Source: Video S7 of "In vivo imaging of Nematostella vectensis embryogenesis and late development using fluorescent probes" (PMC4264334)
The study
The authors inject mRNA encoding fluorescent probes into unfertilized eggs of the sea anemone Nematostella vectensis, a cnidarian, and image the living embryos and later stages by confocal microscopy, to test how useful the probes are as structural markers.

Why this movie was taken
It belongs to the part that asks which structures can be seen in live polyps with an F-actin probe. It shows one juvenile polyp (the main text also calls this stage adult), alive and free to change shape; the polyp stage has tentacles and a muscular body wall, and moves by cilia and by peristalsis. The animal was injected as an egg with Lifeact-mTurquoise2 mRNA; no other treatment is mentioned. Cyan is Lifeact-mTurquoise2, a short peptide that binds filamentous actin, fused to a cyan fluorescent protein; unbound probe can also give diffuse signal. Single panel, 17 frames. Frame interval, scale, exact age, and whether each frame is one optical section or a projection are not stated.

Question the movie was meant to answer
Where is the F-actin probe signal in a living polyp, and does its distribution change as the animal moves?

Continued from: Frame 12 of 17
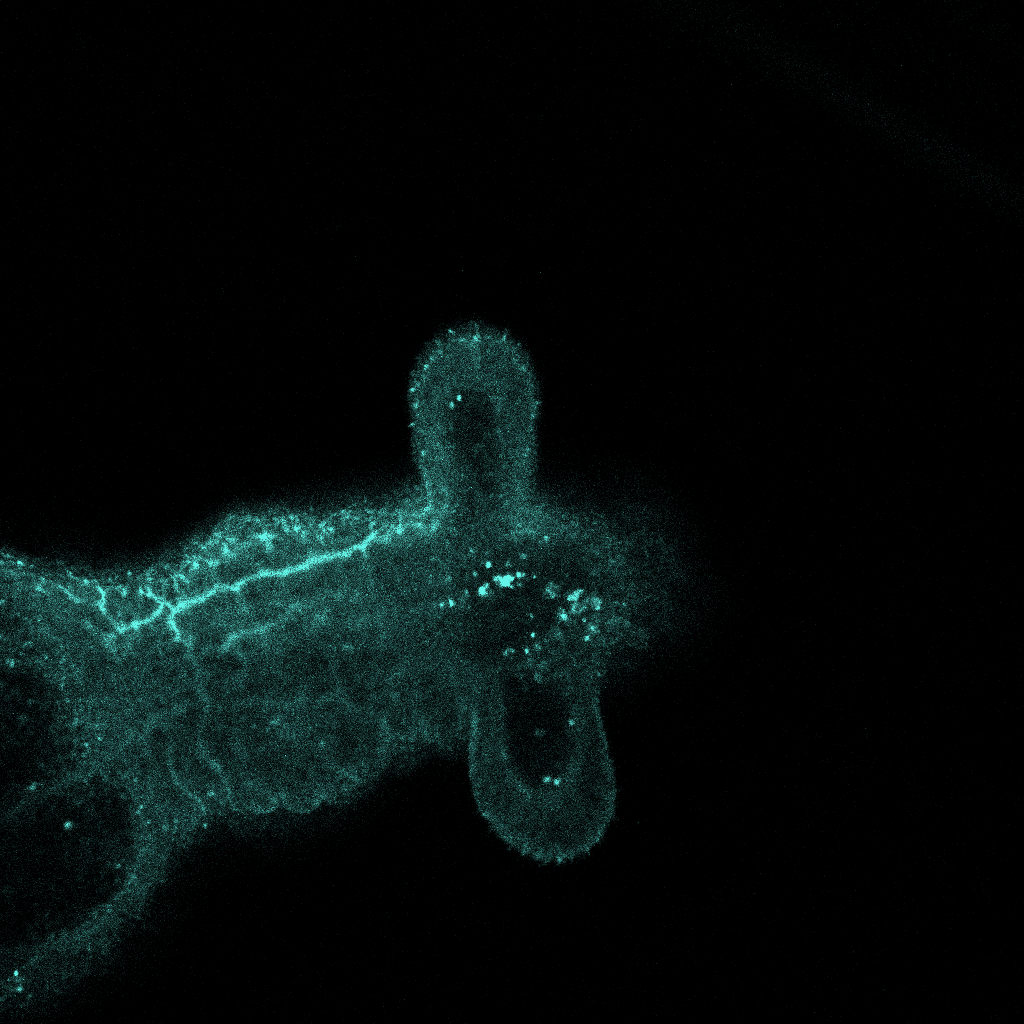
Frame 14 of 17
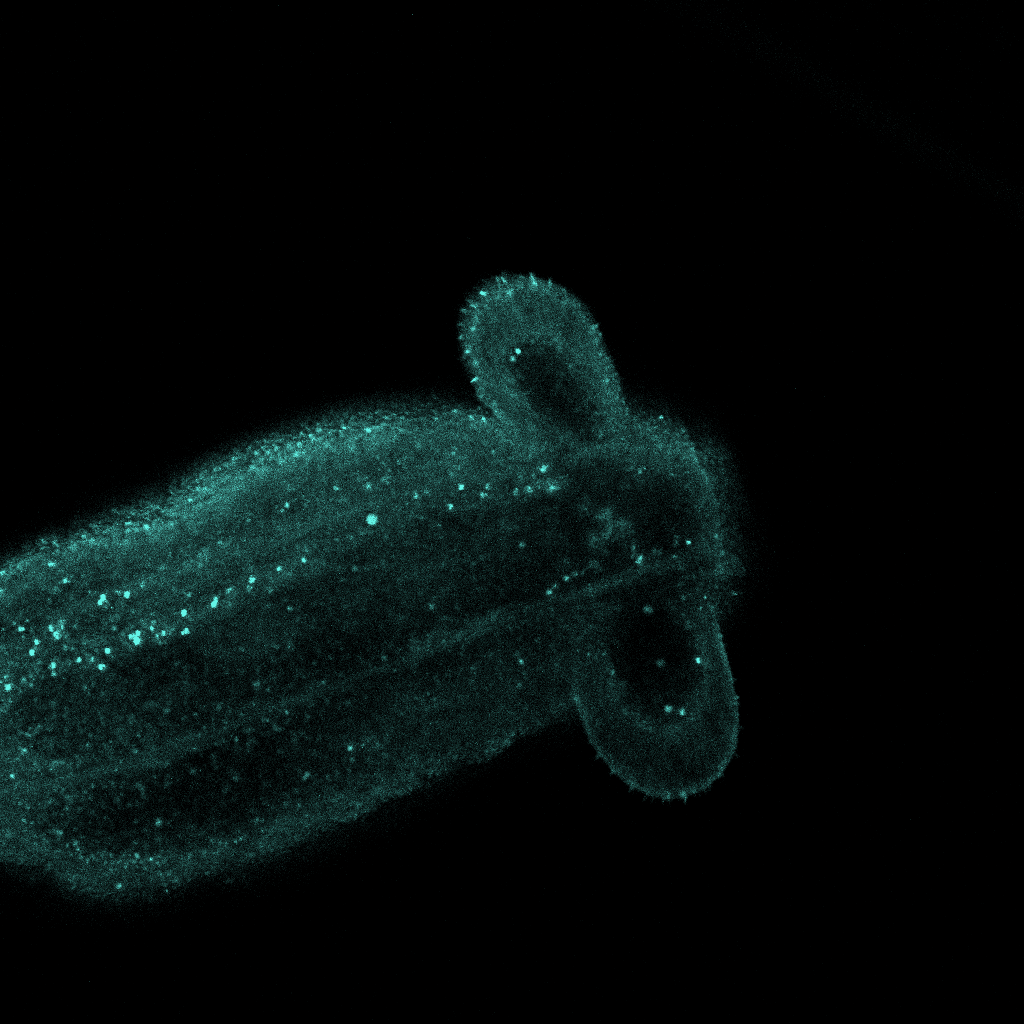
The polyp has refilled its oral column as the constriction moves away from the mouth, which fits an aborally travelling ring contraction. The segment behind the tentacles first swelled while the notch, still creased by paired folds, came to lie farther from the mouth. The folds kept a similar form and their distance from the tentacles grew by roughly 40%, so stretching of the refilling segment may have carried them aborally instead of contraction spreading through new tissue. Detector settings changed at the start of this step, so its duration is uncertain. The notch has now left view or relaxed, and the visible column is smooth and broad. Gut fluid probably re-entered as ring muscle let go, reopening long dark chambers separated by lengthwise strands, probably mesenteries.

The strong lengthwise Lifeact line shrank to a remnant near the tentacle, then vanished once this side bulged too. That favours a pleat edge, although stretching or a focus shift could hide muscle. Apical puncta and tentacle spikes persist, so the folds' signal changes far more than these surface structures.

Granules line one chamber's border in a row, consistent with their sitting in mesentery tissue; fewer bright ones remain behind the mouth, perhaps through a changed focal plane.

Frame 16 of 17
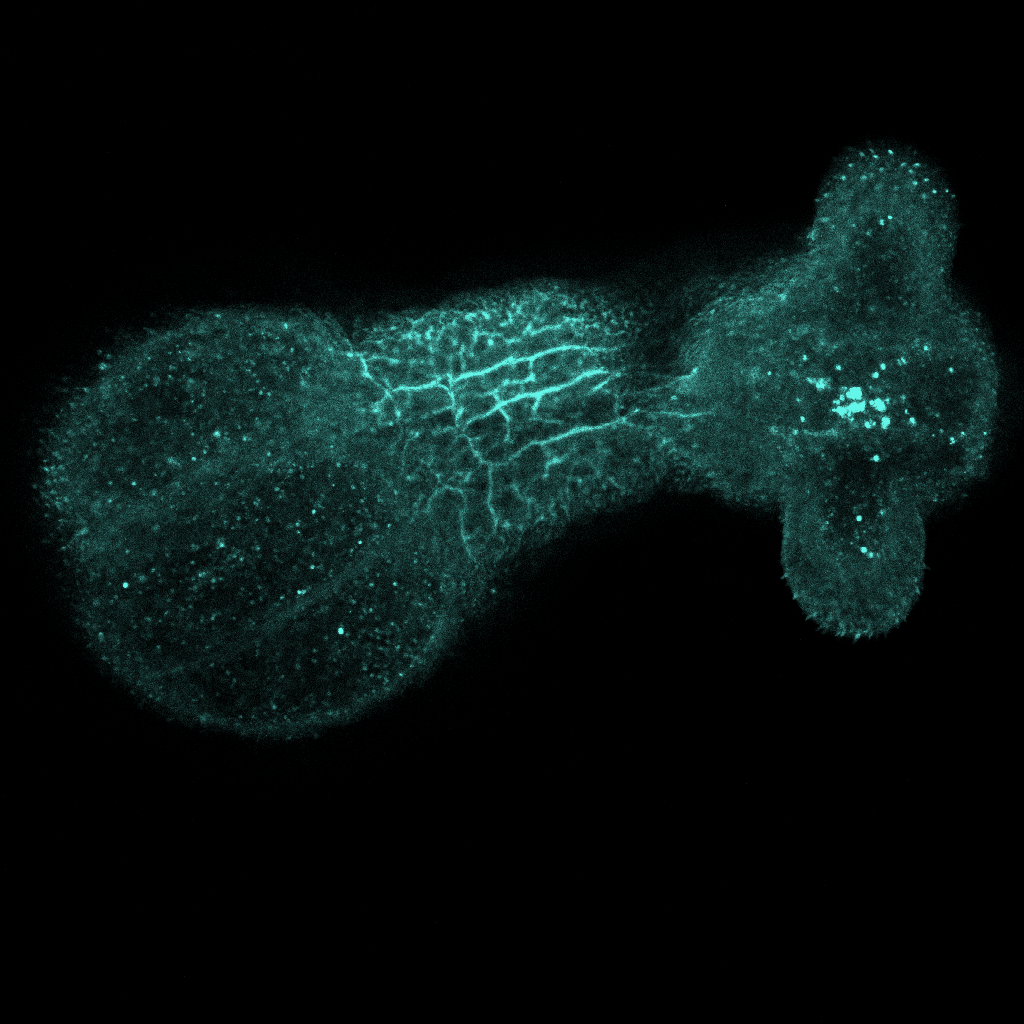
The polyp's column first stayed broad and smooth; in the next view a long stretch of mid-column is strongly contracted, probably by ring muscle. The recording was restarted between these views, with a changed field, less noise and more depth in the image, so neither the speed nor the starting point nor the direction of this contraction can be read. Gut fluid was probably driven both ways: the aboral end is a taut bulb, still divided by faint strands that are probably mesenteries, while the region behind the tentacles stays wide beyond a sharp second waist. The tentacles look shorter, by contraction, tilt or the different view.

The squeezed wall now shows a Lifeact network, with thick lengthwise lines joined by thinner cross-branches. Parallel muscle fibres would not normally branch into such a mesh, so it is best read as interconnected creases where apical and cortical actin is crowded together; muscle may add signal. Surface puncta and internal strands now appear together across the bulb, so the deeper view helps reveal the mesh as a whole, and its apparent strength does not show new actin assembly. The swollen regions in the same view lack it, which ties the mesh to local compression. The bright granules behind the mouth are back in view, as expected from a changed depth or focus.

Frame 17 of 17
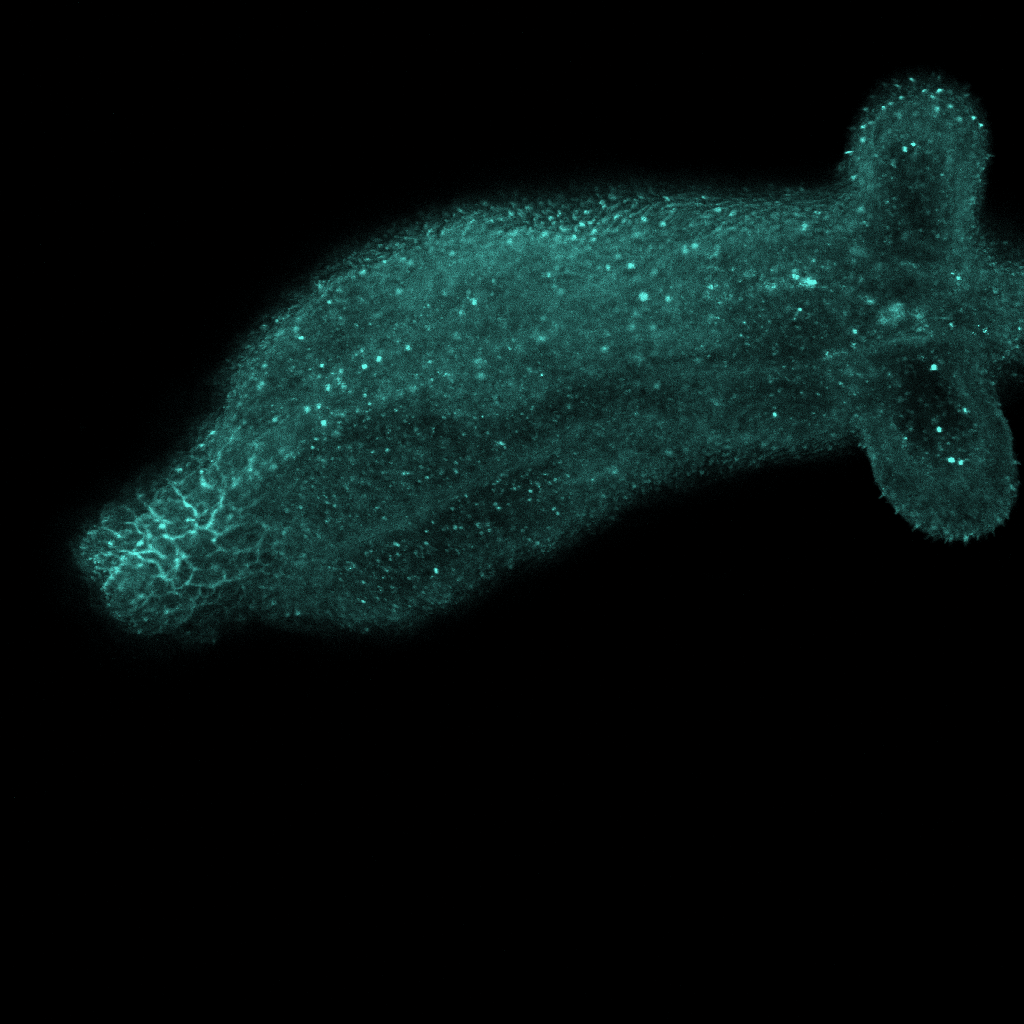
The polyp is now relaxed in mid-column and squeezed at its aboral end. This is the order an aborally travelling ring contraction would give, but the image was again taken with changed settings after an unknown interval, so the two contracted sites need not belong to one wave. The aboral end is a small crumpled cone in place of the taut bulb while the column is full, so gut fluid has probably returned orally. The tentacles look longer again with open lumens, perhaps inflated by that fluid.

The smoothed column has no Lifeact mesh, and a finer, more polygonal one covers the compressed tip. Apical puncta remain visible on much of the smooth column, so focus alone is unlikely to explain the loss there. This strengthens the reading of creases that crowd cortical actin, though rapid, reversible actin rearrangement is not excluded. Across the movie, linear signal follows local compression, while puncta and tentacle spikes persist. The probe's distribution therefore changes with movement, but net actin assembly is not demonstrated.

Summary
The polyp works as a hydrostatic skeleton: muscle in a two-layered wall squeezes enclosed gut fluid, which reshapes relaxed regions. Times are frame numbers, since the interval is unstated. The recording is not one continuous run: field or detector settings change between frames 9 and 10, 12 and 13, 15 and 16, and 16 and 17, so the gaps there are unknown. In frames 1–9, the polyp began pleated in mid-column and relaxed there as the folded zone shifted aborally (frames 1–2). It then narrowed its column while the aboral end swelled into a bulb and the body shortened slightly (frames 3–4). The constriction moved aborally and the bulb collapsed into a puckered tip as a new waist formed (frames 6–8); the tip then reinflated (frame 9). In a later view, the oral column was narrowed (frame 10), the squeezed zone spread aborally and the oral column refilled (frames 12–14). Two further views show a strongly contracted mid-column (frame 16) and a contracted aboral end (frame 17). Repeated aborally travelling ring contractions are the likeliest explanation for frames 1–8 and probably 10–13, and match peristalsis described in Nematostella (PMC6825365). Lifeact lines appeared mainly where the wall was compressed and faded where it smoothed. Tentacles changed less than the column.

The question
The movie answers partly. Lifeact signal lies throughout the body wall, in apical puncta on the column, in tentacle spikes, and in lines and meshes that are probably crowded cortical actin, perhaps with muscle. Its distribution does change with movement: transverse folds (frame 1), a long line in the narrowed column (frame 4), radial lines at the puckered tip (frame 8), a smooth column without strong lines (frame 14), and a mesh on the compressed tip (frame 17). Puncta and spikes largely persist. The long lines branch and run into the surface at notches, which favours infolded wall over longitudinal muscle. The movie cannot separate folding from actin assembly, muscle contraction or focus shifts, nor filament-bound from unbound probe. Brightness should not be compared across the setting changes. The brightest granules may not be F-actin.

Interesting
First, the compressed wall forms a branching mesh (frames 10–12 and 16–17). Epithelium may buckle along preferred lines, perhaps cell borders, storing surface for re-expansion. I am moderately confident in folding, less in cell borders. Imaging a membrane marker with Lifeact in fast three-dimensional stacks would test whether both brighten together.

Second, squeezing shifts aborally within unbroken stretches (frames 1–2, 4–8 and 10–12). In other work, Nematostella waves also travel aborally, at least once a minute, and a nicotinic receptor blocker reduces them (PMC6825365), so nerve-net conduction could set the order. I am moderately confident in the direction, but the control here is a guess. Timed whole-animal calcium imaging, with and without that blocker, would test it.

Third, bright granules form rows along probable mesenteries and cluster behind the mouth (frames 1, 8 and 14). They could be digestive or storage vesicles, autofluorescent material or probe aggregates. I am fairly confident they are mostly held in tissue, but unsure of their identity. Uninjected siblings, a free-fluorophore control, and lysosome or lipid dyes would distinguish these.

